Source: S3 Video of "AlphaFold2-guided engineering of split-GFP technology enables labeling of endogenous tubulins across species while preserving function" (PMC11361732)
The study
The authors design a split-GFP tag for tubulin, the protein that microtubules are made of, and test it in the worm C. elegans, human cells and mouse oocytes. A short piece, GFP11 with flexible linkers (GFP11-i), is inserted into an internal loop of tubulin; it fluoresces only where the other piece, GFP1-10, is also present.

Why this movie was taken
It is part of the test of tissue-specific labelling. The worms carry GFP11-i in their own β-tubulin gene tbb-2, and GFP1-10 is made only in the hypodermis (col-19 promoter). Worms were anaesthetised with levamisole and filmed by spinning-disk microscopy, one frame every 200 ms, about 10 s in all. It is a single small panel in inverted grey: darker means more tagged tubulin. A clock in seconds is printed at top left. The yellow arrow was added by the authors; the caption does not explain it. No scale bar is visible in the frames seen.

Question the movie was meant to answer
Can individual microtubules be followed in the hypodermis of a living worm with this tag, and what, if anything, do they do over a few seconds?

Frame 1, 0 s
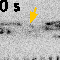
The hypodermis is the worm's skin, largely a thin syncytium that secretes the cuticle, and its microtubules serve as tracks for transport and as structural support. Each microtubule is a polymer of α/β-tubulin dimers. In other cells, GTP-tubulin adds mostly at the plus end, and loss of the GTP cap triggers rapid shrinkage (catastrophe), sometimes reversed by rescue; stable, bundled or anchored polymers may stay unchanged for much longer. Here TBB-2 carries GFP11-i throughout the worm but should fluoresce only where col-19-driven GFP1-10 complements it, so the signal should report hypodermal tubulin, both polymer and free dimer. The test is whether single polymers stand out from that free pool, and whether their ends move within seconds.

At 0 s the tagged tubulin is already in polymer: a thin, uneven filament runs in from one side and fades out, while denser, roughly parallel strands, probably several microtubules together, lie across a gap from it. Only faint patches of signal lie in the gap, near the arrow tip, so it may hold little polymer or polymer outside the focal plane. Short stubs at the lower edge run nearly perpendicular, perhaps a differently oriented array. The thin filament could be a single microtubule, but neither its number of polymers nor its polarity can be read from one frame.

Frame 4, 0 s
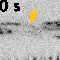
The microtubules neither grow nor shrink measurably over this interval of about 0.6 s (three 200 ms steps). The thin filament keeps its course and still fades out at about the same place short of the arrow tip, and the denser strands across the gap hold their position. This rules out a large, fast collapse, but not slow growth: in the adult worm epidermis, growing ends marked by EB1 advance about 0.26 µm per second (PMC7043892), so the expected gain is close to the blur of this image.

The dark beads along the strands rearrange from frame to frame, and the lower strand looks more broken. Dimers inside a microtubule wall exchange little except at the ends, so this flicker is more likely photon noise or slight focus change than lattice turnover. Uneven labelling, perhaps from the untagged β-tubulin TBB-1, which the epidermis also makes (PMC10511039), could add to the beading. The faint patch in the gap near the arrow tip is different: it stays in one place in every frame, well above the signal around it. It is probably a short, dim polymer lying ahead of the thin filament, although its shape is too weak to follow.

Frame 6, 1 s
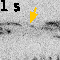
The thin filament now bends near its end: its tip, almost straight at 0 s, curves toward the gap. A microtubule is stiff over this length, so a bend appearing in about 0.4 s probably reflects a push from motors, cytoplasmic flow or the filament's own growth against an obstacle. New dimers added along a curved path would extend the bend, but part of it lies in a stretch that was already there. The strands also look crisper overall, so a focus change may have helped to reveal it. The end reaches no farther than the blur allows, so growth is possible, not established.

Inside the gap, just beyond the arrow tip, the dim patch of tagged tubulin now shows up as a short oblique segment. It has been in this place since 0 s at about the same strength, so it is better read as a short existing polymer, partly out of focus, than as one assembled here. It lies roughly ahead of the curved tip, but a clear break separates them. The denser strands across the gap remain in place.

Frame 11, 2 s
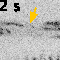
The thin microtubule begins to lengthen during this second. Its end wavers from frame to frame, but taken over the whole second it lies farther into the gap than in the first second, by more than the noise. The downward curve noted at 1 s is kept throughout, so it is a lasting shape rather than a passing flicker. A steady constraint, such as attachment along its length or a neighbouring structure that guides it, now fits better than a brief push. Slow plus-end growth would fit the gain, as would a small slide of the whole polymer; a sustained shrinkage would not.

The oblique segment ahead of it fades somewhat and looks broken in single frames, yet signal stays in the same place throughout. A dim polymer near the focal limit explains this better than disassembly and regrowth, or than noise. Below the thin filament, a dense spot of tagged tubulin at the end of a second microtubule abruptly weakens at 2 s; it could be a small cluster dispersing or polymer tilting out of focus. The denser strands across the gap stay in place, as expected of bundled or anchored microtubules.

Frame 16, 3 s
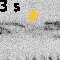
The thin microtubule continues to lengthen at its curved end over this second. Its tip wavers for about 0.6 s, then reaches slightly farther and lower into the gap in the last two time points. The new stretch continues the existing downward curve while the rest keeps its course, as expected if GTP-tubulin adds at a tip guided along a fixed path. That end would then probably be the plus end. A small slide of the whole polymer along the same track remains possible, because its flickering beads give no stable mark to follow.

In the gap, faint tagged tubulin intermittently traces an oblique path from near the arrow tip toward the lower strand opposite. This extends the place where a dim segment has lain since the start and favours a slightly out-of-focus polymer over pure noise, though the trace is too broken to establish a connection. The dense spot at the end of the second microtubule, below, has not come back, leaving a plain sloping line that still ends at about the same place, so the spot was lost without visible shortening. The denser strands opposite show no net change.

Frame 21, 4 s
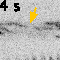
The thin microtubule keeps the length it gained by 3 s and adds a little more: its end lies slightly farther into the gap early in this second and stays there, fading faintly beyond. That persistence strengthens slow plus-end growth along a guided path, and it speaks against a catastrophe. The advance wavers from frame to frame, though, and sliding of the whole polymer is still possible.

Across the gap, the dim oblique segment now becomes a more continuous stretch in the last three time points and reaches toward the lower strand. The lower strand's own inner end has not moved, while the segment's far end advances on it and its near end, by the arrow tip, weakens. A real polymer is now likelier than noise there. It may be growing away from the thin filament, sliding the same way, or tilting into focus; a break still separates it from the thin filament.

Below the thin filament, the second microtubule sharpens into a sloping line. A short strand on the far side of the gap, below the denser ones, begins to lose its inner end at 4 s, possibly early shrinkage, but one time point cannot exclude a focus change.

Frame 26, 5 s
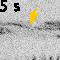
The gap beneath the arrow tip is narrowing: by 5 s, the thin microtubule's curved end has moved closer to the oblique segment, and beads of tagged tubulin trace a path between them in the last two time points. A short weak stretch still separates the two. Because this extends an advance under way since the second second, along the same curve and at a roughly even pace, continued plus-end growth is now the better reading. The segment itself darkens and its far end moves on toward the lower strand, so both fronts travel in the same direction. The lower strand's inner end stays put, which speaks against regrowth from that side. The segment could still be a dim polymer coming into focus.

The short strand on the far side, below the denser ones, retreats: its inner half fades over this second and does not return. Shrinkage after a catastrophe would explain this, but the outer part of the upper strand nearby also dims, so a local focus change is not excluded. The second microtubule below the thin one blurs again, without a clear change in length. The denser strands keep their positions.

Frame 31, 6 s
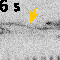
The microtubule now spans the gap, or comes within a blur of doing so: tagged tubulin forms one smooth, shallow curve from the thin filament, under the arrow tip, to the lower strand opposite. The curve is completed at two places close in time. The thin end closes on the rear of the oblique segment, and the front of that segment meets the lower strand. The link is not seen equally well throughout. It breaks up early in this second, is nearly unbroken just before 6 s, and shows only a small break at 6 s. Because the breaks change place while the course stays the same, they are more likely photon noise than repeated loss and regrowth. By now the thin end has added about half of the length it showed at 0 s. With so long and even an advance, plus-end growth along a guided path is strengthened, though a dim polymer settling into focus is not excluded.

The new stretch looks fainter than the older filament behind it, so the older part may hold more than one microtubule, with only one extending. Past the meeting point the lower strand looks darker and more continuous, as the joined segment would make it. The upper strand opposite stays in place.

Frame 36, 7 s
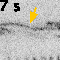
The microtubule across the gap holds its full span through this second, with no sign of catastrophe. Tagged tubulin follows the same shallow curve at every time point, most continuously at about 6.6 s and again at 7 s. Only a weak spot just past the arrow tip comes and goes. A polymer that stays on one course after its end has crossed fits growth along a guided path better than chance alignment of specks, although the crossing itself could still owe something to focus.

Its growing end is hard to see once it meets the oblique segment, because that polymer's own tubulin hides it, but it leaves a trace. The near part of the segment darkens first, just past the arrow tip, and is clearly stronger by 7 s, which is what an end running on beside an older polymer would produce. The flicker within single frames does not undo this rise. The new stretch up to the arrow tip remains fainter than the older filament, so the older part may still hold extra polymer. The second microtubule below and the upper strand opposite show no net change in position.

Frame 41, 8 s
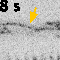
The microtubule keeps its hold across the gap for another second, neither retreating nor changing course, so the crossing has now lasted about 2 s. In other cells, a microtubule that loses its GTP cap typically shortens much faster than it grows, so a catastrophe reaching back into the gap should have cleared this stretch. None is seen.

The hidden end probably continues along the older polymer. The darkening that began just past the arrow tip advances by a further small step toward the lower strand, most clearly in the last two time points. Its pace is close to that of the visible tip before the meeting, so one end growing on at a steady rate explains both. A focus change would more easily darken the whole stretch at once.

The link thins just past the arrow tip at about 7.2 s, is nearly unbroken by 7.8 s and is beaded at 8 s. Similar breaks now appear in the older filament, well behind the growing end, which supports noise or uneven labelling rather than local disassembly. The second microtubule below blurs without clear shortening, and the upper strand opposite stays in place.

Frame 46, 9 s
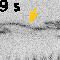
The microtubule still spans the gap, making about 3 s without retreat: tagged tubulin keeps to the same shallow curve, continuous by 9 s apart from a weak spot beyond the arrow tip that comes and goes. Neither catastrophe nor sideways movement is visible, so the new stretch behaves like a stable polymer, perhaps held along the path that guided it.

Past the meeting point, tagged tubulin stays dark at every time point, and the darkening takes in a little more of the stretch toward the lower strand early in this second. The whole stretch now carries roughly twice the signal of the single new stretch behind it. Two overlapping microtubules would explain that, with the newcomer running alongside the older polymer. The dark stretch stops near the place where the lower strand originally ended and does not yet extend along that strand. The end may be pausing there, or may simply not have grown farther; a locally denser or better-focused polymer would look similar.

The second microtubule below and the upper strand opposite waver at their ends, without net change.

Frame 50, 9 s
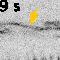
The microtubule ends the movie still spanning the gap on the same shallow curve, nearly 4 s after it first looked connected, with no catastrophe and no sideways shift. Its link beyond the arrow tip thins and returns without retreating.

The overlap inferred at 9 s holds. Single frames break the dark stretch into patches, but its total signal stays at the level reached by 9 s, about double what lay there before the thin end arrived. In the last time point the signal seems to split briefly into two lines at the meeting point, as two side-by-side polymers might, but one noisy frame cannot show that. Whether the hidden end is now paused or still growing stays unknown, because no further advance can be told from flicker.

Over the whole movie, the tag allows one filament to be followed as it probably grows from about 1 s until its end disappears beside an older polymer, at around 8 s, and then persists. The upper strand opposite holds its position, while the short strand below it has lost about half of its visible length. Polarity, and whether the filament is truly a single polymer, remain inferred; an end-binding protein marker would test the growth.

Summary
Microtubules in the worm's hypodermis are polymers of α/β-tubulin that support the skin and carry transport. In other cells, they grow mainly by adding GTP-tubulin at the plus end and shrink rapidly after catastrophe. Here, tagged TBB-2 shows as filaments above a pale background that probably includes free dimer. At 0 s a thin filament ends short of a gap that holds one short, dim segment, with denser strands opposite. The filament's end curves into the gap and, from about 1 s, advances at a roughly even pace along the same curve. Between about 3 and 6 s the dim segment darkens and its far end moves on to meet the lower strand, whose own inner end stays put. By about 6 s the thin end has gained about half of its starting visible length and reaches the segment, so one line spans the gap. From 6 to about 8 s the darkening continues past that point, as if the end were growing on beside the older polymer. No catastrophe of this filament follows. A short strand on the far side loses about half of its visible length, mostly between 4 and 5 s. The upper strand holds its position, as expected of bundled, anchored or paused polymers, though its outer part dims.

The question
The movie answers it largely. Thin hypodermal filaments can be followed for about 9 s in a living worm: the same filament is recognisable at 0, 2, 5, 7 and 9 s. Its most likely behaviour is growth, because one front moves steadily through the gap from about 1 s and then along the polymer it meets. Focus change alone would hardly produce so even a front; sliding of the whole filament is not excluded. The short far strand probably shrinks, with focus as the alternative. Whether the filament is a single microtubule, and which end is plus, cannot be read, and without a scale bar the speed cannot be compared with the 0.26 µm per second of EB1 comets in the adult epidermis (PMC7043892). Tissue specificity is not tested in so small a field.

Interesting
1. The dim segment moves away from the advancing end rather than toward it: its near end weakens while its far end reaches the lower strand. It could be a short microtubule sliding or growing in the same direction, or a tilted one coming into focus. Confidence in the direction is moderate, in the cause low. A photoconverted mark on the segment, filmed in z-stacks with an end-binding protein, would separate these.

2. The growing end keeps one curved course and, on meeting the older polymer, appears to run along it, with about twice the signal of the new stretch where they overlap. EB1 comets run along microtubule bundles in this epidermis (PMC7043892), so an existing polymer may act as the guide. I am moderately sure. Two-colour imaging with an end-binding protein should show a comet continuing through the overlap, and depleting candidate crosslinkers could test the guidance.

3. Short stubs at the lower edge lie nearly perpendicular to the followed filament throughout, at fairly regular spacing. In adult worms, microtubules are parallel and circumferential over the muscles but disordered in the lateral epidermis (PMC7043892), so the field may lie at that boundary. I am fairly sure of the orientation, unsure of their identity. A wider field with junction and muscle-attachment markers would place them.

